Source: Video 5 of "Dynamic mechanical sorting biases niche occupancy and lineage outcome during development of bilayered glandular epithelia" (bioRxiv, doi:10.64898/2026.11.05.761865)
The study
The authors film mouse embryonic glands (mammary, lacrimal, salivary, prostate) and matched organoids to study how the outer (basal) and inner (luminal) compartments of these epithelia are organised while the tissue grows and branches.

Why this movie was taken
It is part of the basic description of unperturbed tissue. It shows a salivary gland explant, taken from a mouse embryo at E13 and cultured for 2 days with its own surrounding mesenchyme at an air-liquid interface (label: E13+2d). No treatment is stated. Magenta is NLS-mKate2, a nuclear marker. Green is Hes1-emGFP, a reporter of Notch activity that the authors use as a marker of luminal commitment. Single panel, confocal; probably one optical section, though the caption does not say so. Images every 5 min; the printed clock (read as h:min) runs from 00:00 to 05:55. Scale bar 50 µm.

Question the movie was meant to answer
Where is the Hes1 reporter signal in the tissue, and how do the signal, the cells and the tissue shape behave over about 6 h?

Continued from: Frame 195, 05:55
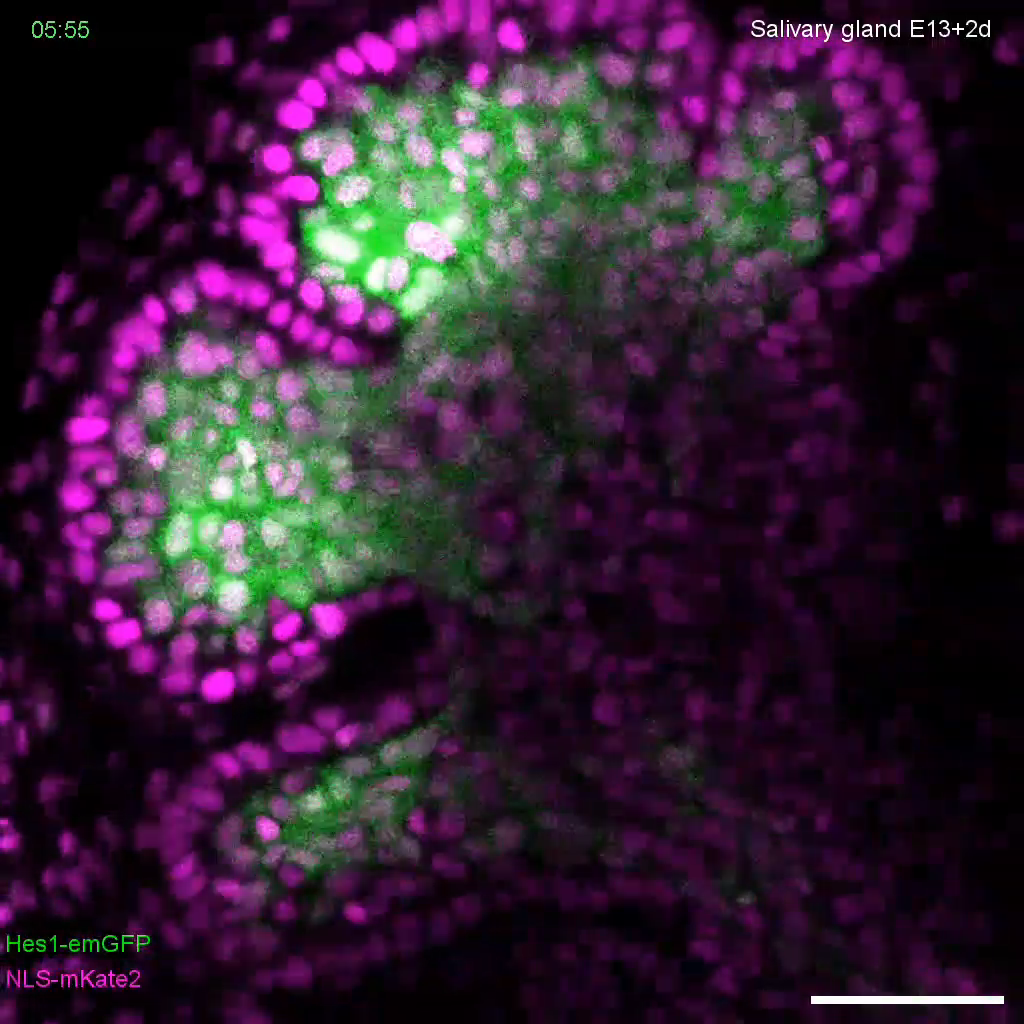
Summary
This salivary epithelium keeps an outer, Hes1-low basal sheet around a solid, Hes1-positive inner mass while its surface folds into lobes. The main cleft deepens through most of the movie: the Hes1-free fold between the lobes grows from about 22 µm at 00:00 to 32 µm at 02:15, 38 µm at 02:35, 50 µm at 04:15 and 55 µm by about 05:05, then holds. About half comes from inward movement of the tip and the rest from lobes bulging outward; this is one optical view. A second cleft appears around 01:40–02:15 and deepens to about 28 µm, setting off a small bud. Repeated loss and recovery of compact mKate2 over about 15–20 minutes suggests mitosis in the sheet, just inside it and among reporter-positive cells. Cells also cross the border. One basal-row cell rounds up inside the row (02:05–02:20), and its probable daughter returns to the row by 04:10–04:15. Another, with rising reporter, leaves the row and joins the inner mass (04:10–05:10). The compartments thus persist as a pattern while their members change.

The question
The movie answers this largely. The reporter is in inner cells of every lobe in focus, throughout, with little or none in the basal row (00:00, 02:15, 03:25, 04:55, 05:55), in line with Hes1-positive cells at the inner layer and the ligand Jag2 at the outer layer of E14.5 glands [PMC7614884]. Levels differ between inner cells and rise over the movie, by about a third in the upper lobe and a fifth in the lower, more than mKate2 does; accumulation of a stable reporter could explain this. The dim centre probably reflects depth. Shape change is clear: lobes expand, the main cleft deepens and a second forms. Cell behaviour is partly resolved: two border crossings can be followed, and the authors mark the same cells in an annotated close-up of this gland (Video S7). Weak points are the mother–daughter link at 02:20–02:25, which falls between frames, and the lack of a basement membrane marker. Reporter location alone does not prove luminal commitment.

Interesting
1. Position and reporter may be uncoupled. The probable daughter of a basal cell borders Hes1-positive cells for about an hour (02:25–03:30) without gaining reporter, then returns to the row by 04:10–04:15. A crown cell gains reporter while still between basal nuclei (04:10–04:25) and only then moves inward. Reporter state, rather than place, may predict where a cell settles. Confidence is moderate: two cells, one plane, and entry into focus could mimic the gain. Volumetric tracking of sparsely labelled basal cells with a basement membrane marker and a faster Notch reporter would test it.

2. Hes1-positive cells still divide, so Notch activity need not mean cell-cycle exit. Nuclear mKate2 drops abruptly while reporter stays level in the upper lobe (03:00–03:10) and under the lower crown (04:25–04:40), and probable sisters at 02:15 both carry intermediate reporter. Mitotic cells are known in both outer and inner compartments at E12 [PMC3836695]. Confidence is fairly high. Phospho-histone H3 staining or a FUCCI reporter combined with Hes1-emGFP would test it.

3. The upper lobe keeps a Hes1-high cluster beside the main cleft, and its mean reporter rises by about a third while the fold deepens. Local Notch signalling could be stronger there, or long-lived GFP and depth could make it look so. The rise is fairly sure, a link to the cleft is speculative. Ratio imaging in three dimensions across many clefts, plus Notch inhibition, would test it.

